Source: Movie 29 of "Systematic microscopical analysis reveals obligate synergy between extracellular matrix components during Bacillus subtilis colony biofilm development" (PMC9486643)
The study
The authors film colony biofilms of B. subtilis NCIB 3610 and of mutants lacking extracellular matrix genes, growing on MSgg agar at 30 °C, and measure how the biomass grows and moves.

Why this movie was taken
It belongs to a set comparing wild type and matrix mutants in regions next to, and interior to, the colony's outer edge. The label reads tapAtasA: a double deletion lacking TasA, a matrix fibre protein, and TapA, which may anchor TasA to cells and can template its fibres. This series appears to be the one viewed at the biofilm-air interface; a matching series views the biofilm-agar interface. Cells were mixed about 20% GFP-expressing to 80% unlabelled, so grey-white signal is constitutive GFP, for contrast. Confocal imaging, 10x objective, single panel; outward growth runs left to right. The printed clock runs from 12h:0m to 26h:42m after deposition, apparently 18 min per image. Scale bar 100 µm.

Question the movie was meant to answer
How does the biomass in this region change over about 15 h, and does it move, and if so which way?

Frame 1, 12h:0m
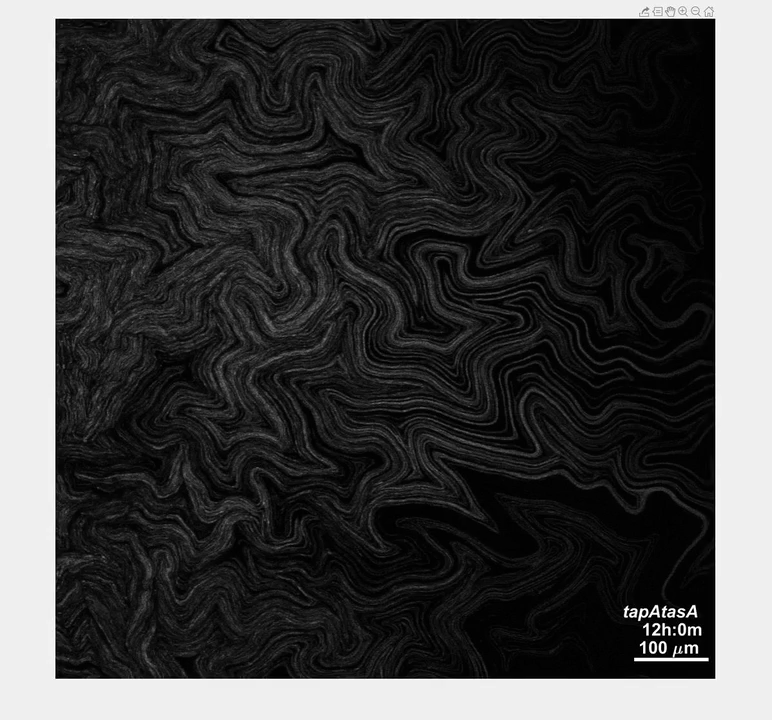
This is a *Bacillus subtilis* colony spreading over nutrient agar, built largely of long chains: daughter cells divide but stay joined end to end, as known for cells in the non-motile, matrix-producing state. Each chain lengthens along its whole length, so growth confined by neighbours and by friction with the agar puts it under compression, and it buckles. Wild-type cells embed these chains in exopolysaccharide, TasA fibres and a BslA surface coat. This double mutant lacks TasA and TapA but should still make the other components, so the movie probes how biomass grows and moves without the fibres.

At 12 h the mutant cells are already organised into aligned bundles, folded into hairpins and nested zigzags over tens to hundreds of micrometres, so chaining and buckling do not require TasA or TapA. GFP-expressing lineages run as continuous lines because kin stay attached; the dark bands between them probably hold unlabelled kin, though some may be real gaps. Toward the interior the bundles are dense and tightly packed, while in the outward direction the strands become sparser and fainter, probably because the biomass is thinner there, although a tilted focal plane could add to this. Direction of movement cannot be judged from one frame.

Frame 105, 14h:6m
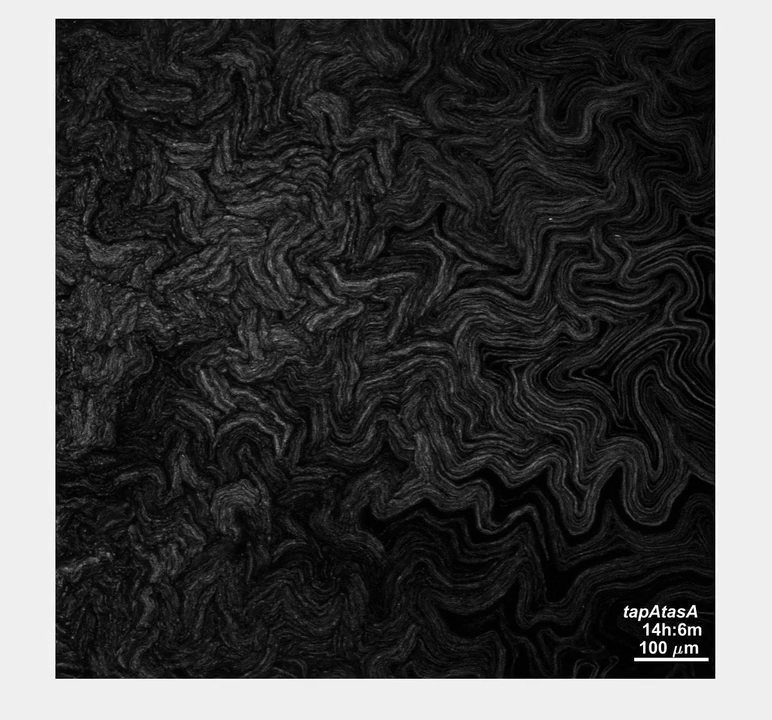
The chains keep elongating, and the layer answers differently in its two zones. In the crowded interior, new length is taken up by folding in place: bundles deform locally and show no common drift. Toward the colony edge, the same folds also travel outward. The shift grows steadily across the field, from nothing in the interior to about 80 µm over two hours in the outermost strip, where many strands leave the view. It slows from about 65 µm/h to about 10 µm/h as the space fills. Because the interior stays put, growth within the outer zone itself probably pushes its strands forward, as known for chain loops that push themselves away from the colony (PMC4403855).

The bundle bordering the dark lane, nearly straight at 12 h, buckles into zigzags several tens of micrometres deep and bulges into the lane, which narrows. Sparse, faint outward strands become dense nested folds, partly because biomass from further in has moved there, though a focus change could add to the brightening.

In the interior, long continuous lines give way to short, crumpled, crossing segments, and this texture spreads outward. Probably compressed bundles are buckling out of the plane and stacking, so the optical section cuts them into pieces; chain breakage could look similar. Either way, outward travel, dense packing and crumpling all proceed without TasA and TapA.

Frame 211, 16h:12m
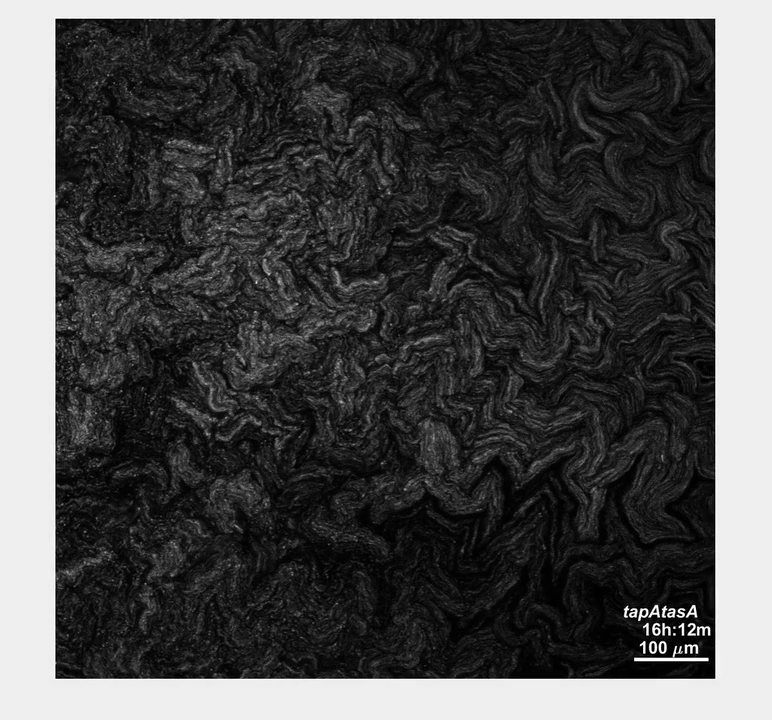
The chains are still lengthening, but the layer now has little free space, so compression wrinkles bundles that are already folded. Strands along the Y-shaped bundle junction and the nearby hook-shaped bundle, smooth at 14 h, develop kinks roughly ten micrometres apart on top of the older folds, while both structures remain recognisable. The outward travel has dropped to a creep: relative to the still interior, biomass near the colony edge advances only about 10 µm in two hours, against about 80 µm in the two hours before, and the middle of the field about 5 µm. Local crumpling now takes up more of the growth than travel does.

On the outward side, open loops pack into thick, pleated cords and the dark gaps between them shrink. The large lobes beside the lane broaden and turn angular as they press against the opposite bundles, leaving narrow clefts. The zone thus repeats, later, what the interior did, as expected if crowding progresses outward.

In the interior, more bundles lose their continuous lines to a speckled texture. The specks may be chains tilted upright and cut end-on, though chain breakage or separated cells remain possible. The change is gradual, consistent with steady growth.

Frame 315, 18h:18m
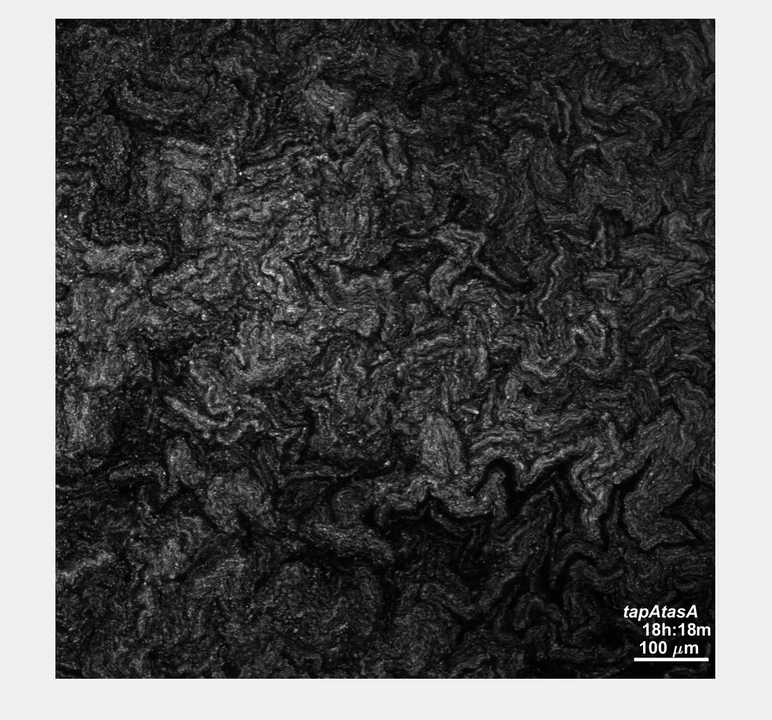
The chains are probably still lengthening, and with the plane nearly full, crumpling now dominates the outward zone too. Its long parallel strands break up into short, wavy, speckled segments, and the Y-shaped junction loses its smooth arms, so the texture first seen in the interior now covers most of the region. Buckling out of the plane remains the likeliest cause, because large bundle outlines survive while the fine lines within them fragment; chain breakage is not excluded.

The biomass still creeps outward. Relative to the interior, the strip nearest the colony edge advances about 10 µm in two hours and the middle of the field about 5 µm, nearly all of it in the same direction, so the layer is stretching slightly toward the edge. The oval bundle above the lane moves outward by about 7 µm and the hook-shaped bundle shifts by less while becoming more kinked.

The lane has stopped closing: parts stay open as dark, sharp-edged clefts, and some look wider, while bundles beyond it dim. Possibly the bundles on either side now sit at different heights, making the clefts creases in a thickening layer, though a focus shift could contribute.

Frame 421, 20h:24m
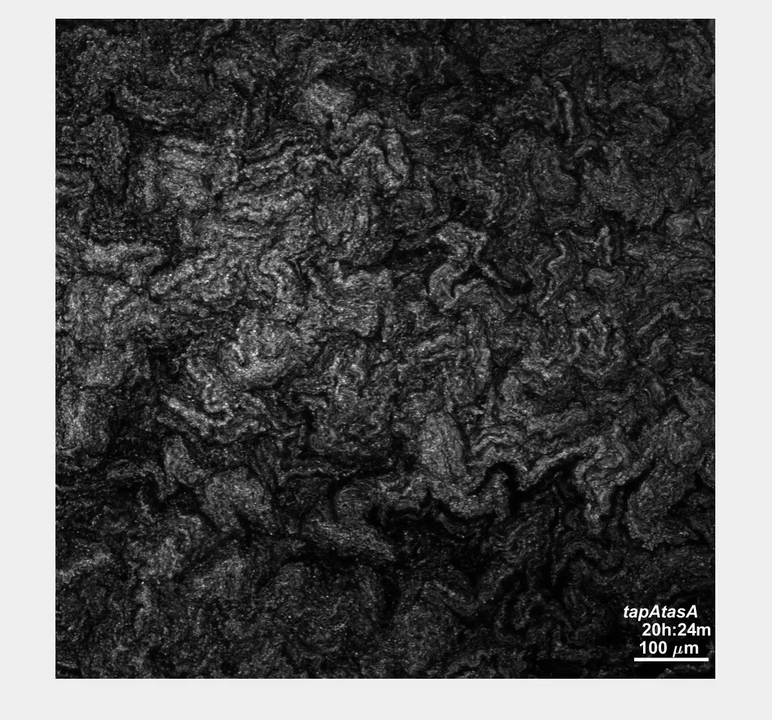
The layer is nearing a halt. In the interior, the crumpled bundles keep their outlines, neighbours and positions to within a few micrometres over two hours. The outward creep persists but weakens: relative to the interior, the strip nearest the colony edge advances about 7 µm in two hours, and the oval and hook-shaped bundles about 4 µm. In-plane rearrangement is also slower than when the folds were forming. Either packed neighbours now block sideways motion and new length goes upward, or growth itself is slowing, perhaps from nutrient or oxygen limitation; one optical plane cannot separate these.

The outward zone is still changing most. Its remaining smooth, parallel strands turn finely wavy and speckled, the angular lobes beside the lane lose their sharp edges, and several thin clefts there blur or fill. This suggests that chains there are still buckling, now on a scale of several micrometres, though a small focus change would also blur them. The main clefts of the lane persist, so the crease reading remains possible.

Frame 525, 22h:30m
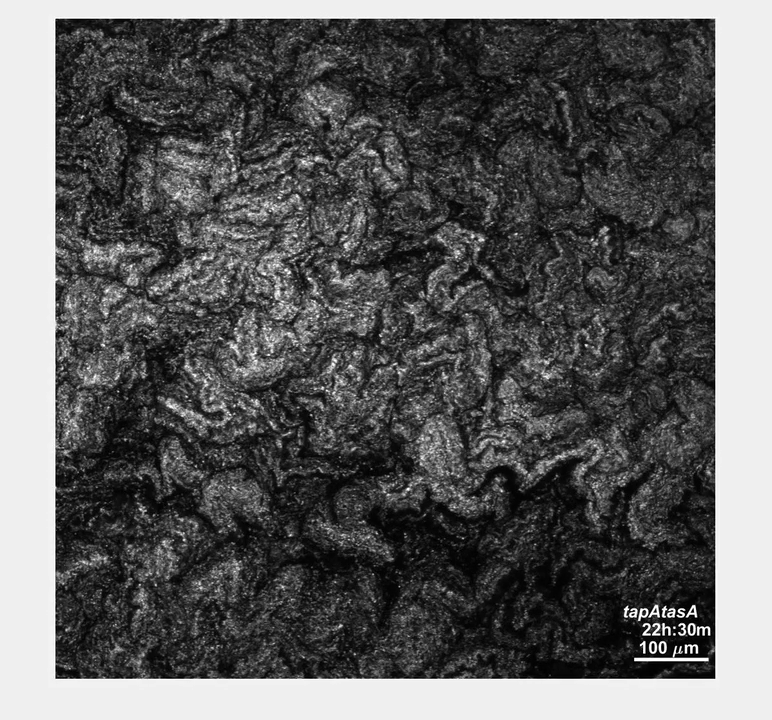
The layer is now essentially locked in place across the region. The interior folds keep their positions and neighbours, the oval and hook-shaped bundles shift outward by only about 2 µm, and the outward creep fades to 2-3 µm in two hours even nearest the colony edge. Without TasA and TapA, crowding and entanglement, perhaps with remaining matrix and adhesion to the agar, seem enough to hold the biomass.

What still changes is fine structure, chiefly in the outward zone. Its last continuous zigzag strands fade into speckle, leaving rounded, grainy patches bounded by dark clefts, much like the interior. This gradual change argues against a complete halt and fits slow out-of-plane buckling, though chain breakage or a small focus shift could look similar. The lane's main clefts persist.

GFP signal keeps climbing, by roughly a quarter to a third over these two hours in every zone, continuing a rise under way since the first hours. Brief dips and jumps ride on it and strike all zones together, so those are probably optical. The steady part could mean more cells in the optical section, or GFP accumulating as slower growth dilutes it less; this movie cannot tell which, and a slow focus or gain change is not excluded.

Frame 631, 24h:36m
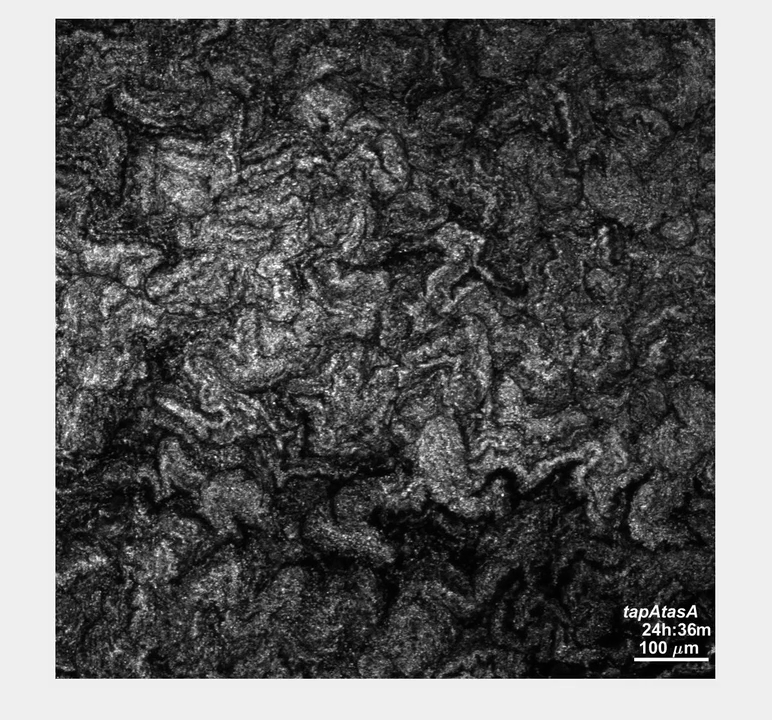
The mutant layer stays locked in place for another two hours, and the outward creep can no longer be detected. The oval bundle, the hook-shaped bundle and the clefts of the lane keep their shapes and neighbours, with typical shifts of one to two micrometres and no common inward or outward drift. Growth confined to this plane should keep deforming the folds, so the cells are probably growing slowly, or any new length is going up or down out of the section; these frames cannot say which.

The small change is in fine structure, and is greater in the outward zone than in the interior. Bundles there stand out more clearly as rounded lobes separated by thin dark seams. Packed bundles may be settling into discrete domains, or the section may now cut them at a slightly different height.

GFP brightness fluctuates from image to image in all zones together, probably for optical reasons, but it does not return to its earlier level and edges upward by several percent. The rise is therefore sustained, although its cause, whether GFP accumulation, added cells or slow optical change, stays open.

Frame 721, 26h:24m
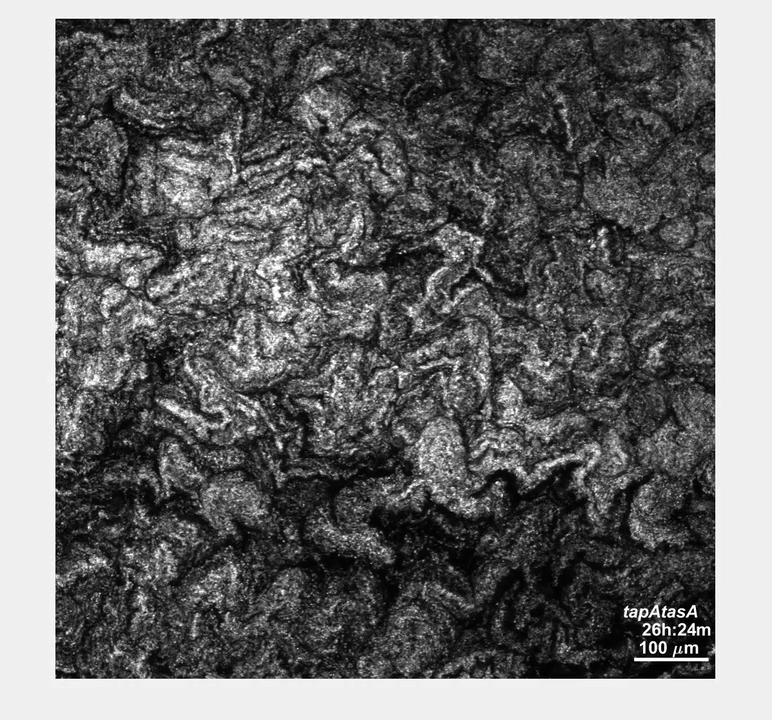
The mutant layer is now close to mechanically static. Over nearly two hours the interior bundles keep the same folds, seams and neighbours. The oval bundle, the hook-shaped bundle and the lane's clefts shift by only a micrometre or two, with no meaningful inward or outward drift. Crowding and entanglement probably still block sideways motion, while growth is either slow or directed out of this plane.

Many interior bundles still carry wavy, parallel bands of GFP-expressing cells, so local alignment of kin survives the crumpling. This makes wholesale chain break-up and mixing less likely, though not excluded. GFP brightness has risen by about a fifth in all zones, unevenly but on the same long climb, with the pattern unchanged; it could reflect GFP accumulating in slow-growing cells as well as added cells.

Across the movie, the interior crumpled in place early. The outward zone first travelled toward the colony edge, by about 80 µm in the first two hours near its outer side, then crumpled, and its creep died away by about 22 h. How TasA and TapA alter this requires the wild-type comparison.

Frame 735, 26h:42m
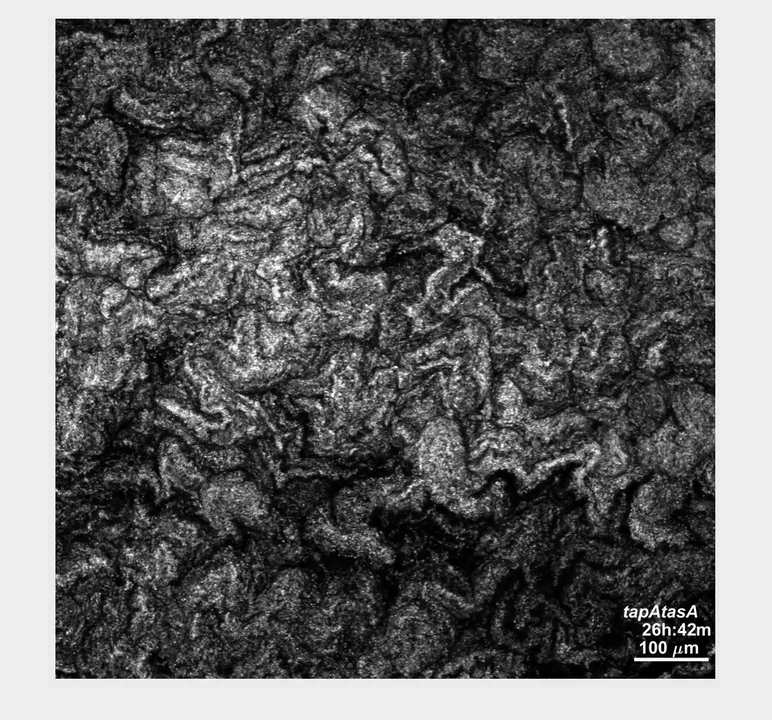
The mutant layer did not visibly change over these 18 minutes. Interior bundles keep the same folds, seams and bands of GFP-expressing kin, and the oval bundle, the hook-shaped bundle and the lane's clefts stay in place to within a micrometre. So short an interval could hide slow growth, but the stillness fits the stall seen since about 22 h. GFP signal dips by about a tenth, nearly equally everywhere and with its pattern unchanged, which is better read as a focus or imaging fluctuation than as lost cells; it takes back only a small part of the long rise.

The movie therefore ends with a packed layer that no longer travels in this plane. Chains lacking TasA and TapA first folded in place in the interior while the outer zone moved outward; that motion then slowed to a creep as crumpling spread, and finally stopped, probably because crowding and entanglement block sideways motion while growth slows or turns out of the plane. A single optical section cannot separate those two possibilities, nor tell whether the colony is still thickening.

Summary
*Bacillus subtilis* daughter cells stay joined in chains. As confined chains lengthen, compression buckles them. At 12h the mutant's chains already lay in aligned, folded bundles, dense in the interior and sparser outward, so chaining and folding do not require TasA or TapA. By about 14h interior bundles were crumpling in place, while outward folds had travelled toward the colony edge and packed into nested folds. At 16h12m smaller kinks, roughly ten micrometres apart, wrinkled existing folds, and the interior had turned speckled. By 18h18m the same texture covered most of the outward zone, probably because chains buckled out of the optical plane, although chain breakage is possible.

Outward creep weakened through 20h24m and was gone after about 22h30m, when outward strands had also lost most of their fine lines. Large bundles and clefts then persisted as rounded, grainy lobes. Crowding and entanglement probably blocked sideways motion, while growth slowed or turned out of the plane; one section cannot separate these.

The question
The biomass does move, outward, but only in the outer part of the region and mainly early. Between 12h and 14h6m the interior shows no net travel, while the outermost strip moves about 80 µm toward the colony edge, slowing from about 65 to 10 µm/h. Relative to the interior, that strip then advances about 10 µm in each of the next two two-hour intervals, 7 µm by 20h24m, 2-3 µm by 22h30m, and nothing measurable after that. The oval bundle above the lane moves outward only about 12 µm from 16h12m to the end. No sustained return toward the interior is seen. Since the motion begins outside a stationary interior, growth in the outer zone probably drives it, rather than a push from further in. A *bslA* movie of the same set shows a similar early outward burst at its outer side, so this is not special to losing TasA and TapA. At the same time the biomass fills the plane and crumples, interior first. Vertical movement, total biomass, and the effect of losing TasA and TapA need depth data and the wild-type movie.

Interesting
1. Folding proceeds from broad folds (12h) to fine kinks (16h12m) to speckle. This could mean that lateral confinement rises until only short-wavelength or vertical buckling remains. The sequence is clear, the cause moderately likely. Test: z-stacks with a membrane dye, to distinguish upright chains from broken ones.

2. The lane bordering the bundles at 12h narrows and deforms until about 16h, yet dark clefts remain there at 26h42m. Early gaps may leave lasting creases, possibly fluid channels, or the clefts may hold unlabelled cells. Persistence is fairly certain, function a guess. Test: label all cells and apply a fluorescent tracer.

3. GFP brightness rises steadily, nearly threefold in the interior and more outward, beneath brief fluctuations shared by all zones. The sustained rise is certain, its cause is not: denser packing, GFP accumulating in slow-growing cells, or slow optical change could contribute. Test: a second constitutive fluorophore, a growth-rate reporter and fixed-gain z-stacks.

